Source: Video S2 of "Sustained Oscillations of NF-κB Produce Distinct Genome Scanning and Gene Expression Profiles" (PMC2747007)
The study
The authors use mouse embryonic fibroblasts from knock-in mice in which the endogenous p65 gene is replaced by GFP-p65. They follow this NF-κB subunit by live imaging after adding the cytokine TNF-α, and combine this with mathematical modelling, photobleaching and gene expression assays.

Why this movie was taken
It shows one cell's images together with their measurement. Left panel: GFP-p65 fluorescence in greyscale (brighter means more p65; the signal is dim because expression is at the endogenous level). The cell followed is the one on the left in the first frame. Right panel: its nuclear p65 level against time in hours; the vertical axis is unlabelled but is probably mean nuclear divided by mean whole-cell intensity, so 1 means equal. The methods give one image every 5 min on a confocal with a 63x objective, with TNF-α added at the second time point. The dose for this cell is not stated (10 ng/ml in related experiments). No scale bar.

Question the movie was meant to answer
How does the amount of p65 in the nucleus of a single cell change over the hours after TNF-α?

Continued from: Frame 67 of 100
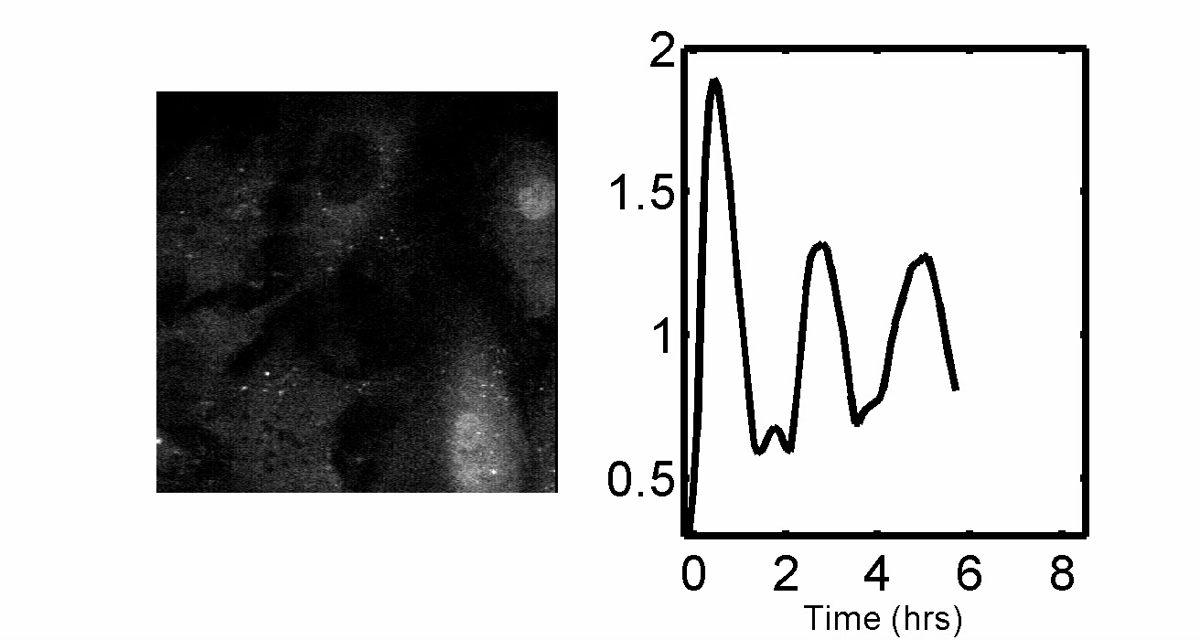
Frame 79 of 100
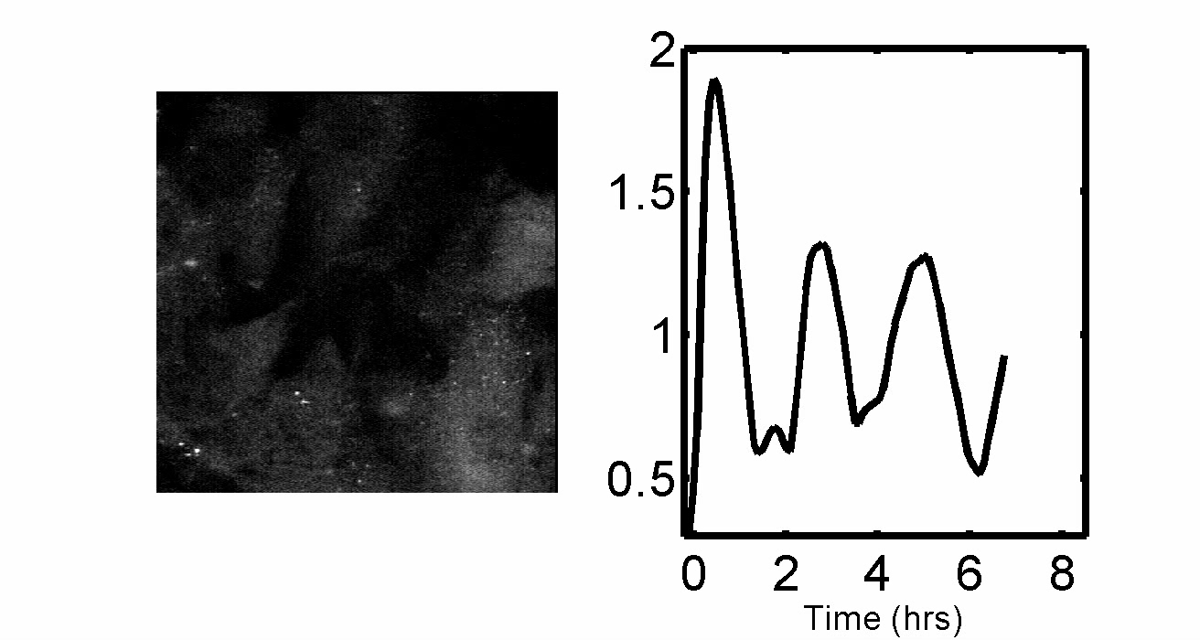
The tracked cell has now finished its third export and begun a fourth round of p65 entry. Its nucleus darkens into a sharp oval as the trace slows into a trough of about 0.52 near 6.2 h. Over the next half hour or so that oval brightens toward the cytoplasmic level and the trace climbs to about 0.92. The cytoplasm also dims somewhat, but the nucleus gains signal itself rather than merely losing contrast, so this is real import, probably as IκBα declines under continuing IKK activity.

This trough is the lowest since TNF-α was added, so p65 recapture has not weakened; smaller peaks have not meant a leakier off state.

Neighbours run in the opposite direction. The cell at the lower edge lets its bright nucleus merge with the cytoplasm roughly 50 min to an hour after the tracked cell passed the same point; it also spreads, but the lost contrast fits export. The neighbour beside the tracked cell, on the side away from the upper neighbour, darkens its nucleus into a distinct disc just as the tracked nucleus refills. The upper neighbour's small nuclear compartment fades into an evenly bright cell, possibly late export, though that cell is moving.

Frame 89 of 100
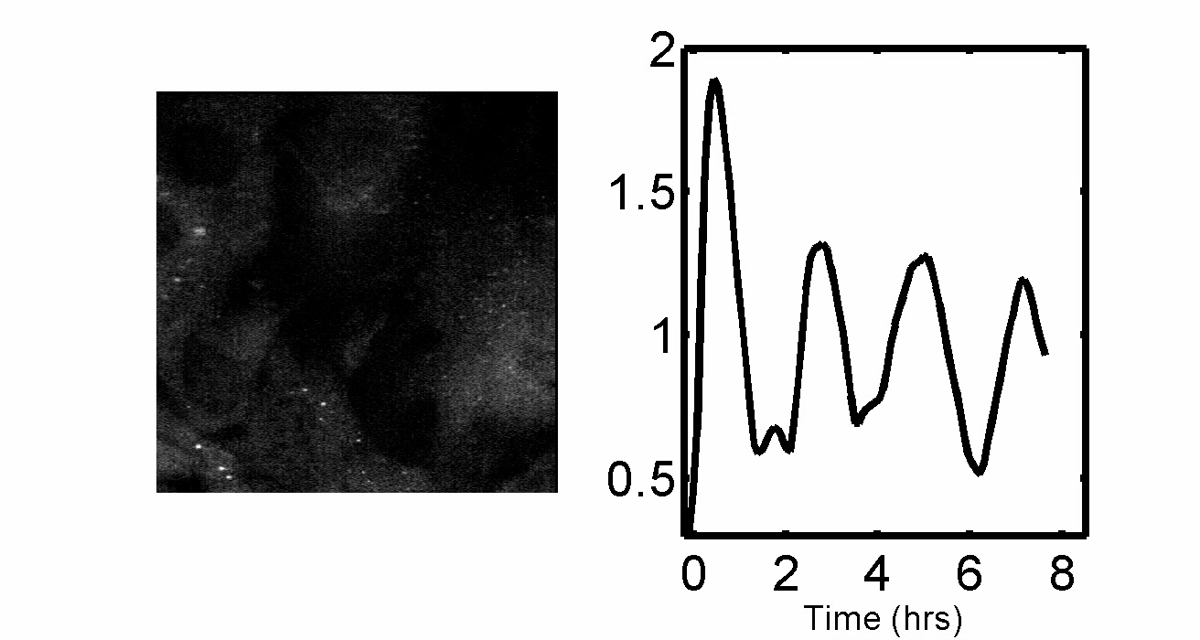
The tracked cell has now passed its fourth peak of nuclear p65 and is exporting again. The trace climbs from 0.92 to about 1.19 at 7.2 h, then falls to about 0.93 within 25 min. The images follow it: although the cell is spread and dim, its nucleus fills until it is modestly brighter than the cytoplasm, with dark probable nucleoli inside, exactly around the peak. It then sinks below the cytoplasm again. That is a genuine entry followed by net exit, probably as new IκBα builds up.

Peaks at roughly 0.5, 2.8, 5.0 and 7.2 h keep a period of about 2.2 h, while their height slips only slightly from 1.3 to 1.2 after the large first burst. This points to a loop sustained by continuing IKK activity, with feedback delay setting the period.

Beside the tracked cell, the neighbour that was clearing its nucleus now keeps it sharply dark throughout this peak, so the two are close to opposite phase. The cells on the other side blur together without clear nuclei, so their phase is unreadable.

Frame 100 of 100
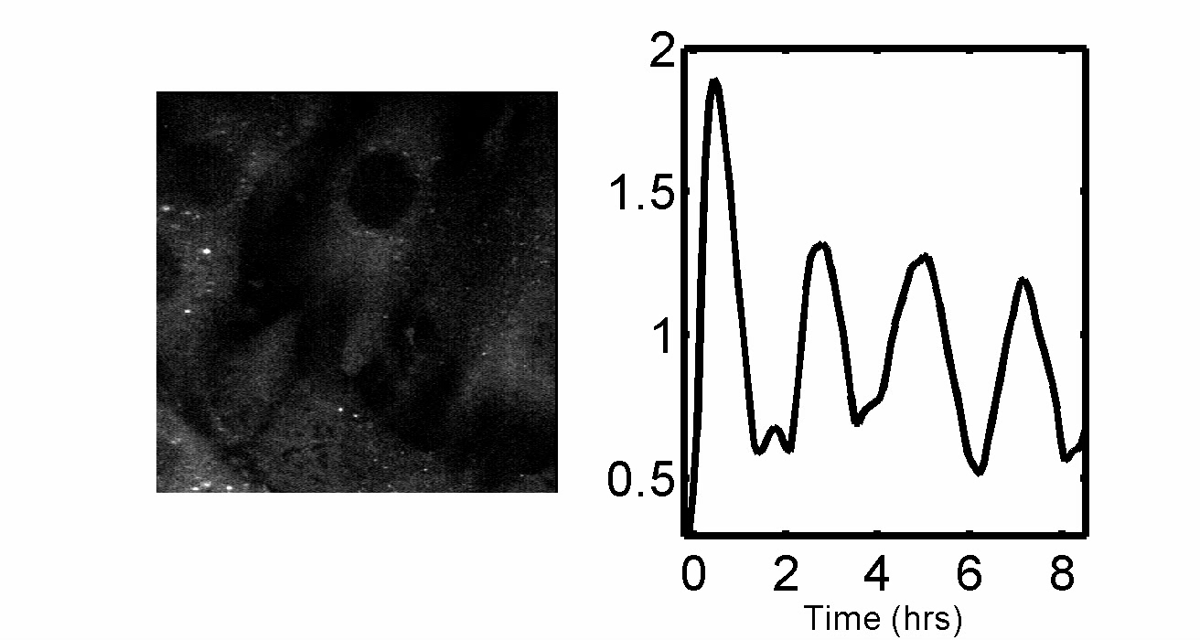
The tracked cell has now completed a fourth round of p65 export. Its nucleus goes from slightly dimmer than the cytoplasm to a sharply dark oval in about 20 min, and stays dark, while p65 remains bright in the cytoplasm next to it. The trace falls from 0.93 to about 0.57 near 8.1 h, as deep as most earlier troughs, so recapture, probably by newly made IκBα, still works after eight hours. Sharper focus helps the oval stand out, but its nearly empty interior is real clearance. The final rise to about 0.67 could be a fifth entry starting, but the nucleus does not visibly refill and the earlier bump at this level led nowhere.

The neighbour beside it keeps its nucleus dark throughout, so for the moment both cells are in the off state, although they reached it more than an hour apart.

Overall, nuclear p65 rises in four pulses about 2.2 h apart: one large, then three smaller and similar. That suggests delayed feedback under continuing IKK activity, rather than a plateau or a quickly damped response.

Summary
These fibroblasts hold NF-κB in the cytoplasm until TNF-α sends it into the nucleus, and the tracked cell then cycles it in and out for over eight hours. GFP-p65 is excluded from the nucleus at rest, enters strongly by about 10 min, and peaks near 1.9 at 0.5 h with the cytoplasm almost emptied. Export follows, reaching about 0.6 by 1.4 h. Smaller entries peak at about 2.8 h (1.3), 5.0 h (1.27) and 7.2 h (1.2), with troughs near 0.7 at 3.6 h, 0.5 at 6.2 h and 0.57 at 8.1 h.

In all four rounds the nucleus reverses contrast with the cytoplasm, and in the first the cell's total signal stays about level, so protein is relocating. From other work, IKK triggers IκB destruction, freeing p65, which induces new IκBα that recaptures it. That delayed feedback probably drives these cycles, but only p65 is visible here. Several neighbours reverse contrast too, out of step with the tracked cell.

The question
Nuclear p65 rises and falls repeatedly after TNF-α: one large pulse, then three smaller ones of similar height, about 2.2 h apart, with no clear trend in trough depth. For the cell measured, the movie answers this clearly. Frames 1, 4 and 7 show entry, 13 and 26 export, 38 and 48 the second round, 61 and 67 the third, and 79, 89 and 100 the fourth. The fourth has the weakest nuclear peak because the cell is spread and dim, but the same nucleus can be followed through it and agrees with the trace. Focus, shape changes and smoothing limit exact heights and onset times; the trace starts rising before the nucleus fills. One cell cannot show how typical this is: in another study of GFP-p65 knock-in fibroblasts the usual spacing was nearer 90 min and later peaks were often close to the first (PMC3942427). The movie does not test mechanism.

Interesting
Neighbours share one stimulus and enter within about 5 min of each other, yet later drift out of phase. A lower-edge cell exports about 25 min after the tracked cell in one round and nearly an hour after it in the next. The upper neighbour takes about 50 min longer over its first export, refills half an hour late, then holds p65 for over three hours. Each cell's feedback may keep its own timing, so population averages look damped, as reported for these cells (PMC3942427). I am fairly sure of the drift, less of exact lags, since cells move. Tracking many cells in a larger field, with a nuclear marker, would test it.

Amplitude drops once, while spacing stays nearly constant. A20 or leftover IκB might limit later entry without setting the period. The drop is clear, its cause a guess. A20 knockdown, with IKK activity and IκBα measured over time, would test it.

The first trough lasts about 0.7 h with a small bump that the nucleus does not show, whereas the third turns sharply. The cell may be briefly refractory after the large pulse; in neuroblastoma cells, TNF-α pulses less than 100 min apart often fail, depending on A20 (PMC4935804). Measurement noise is also possible; I am unsure. Second TNF-α pulses at varied delays, with unsmoothed traces from many cells, would distinguish these.

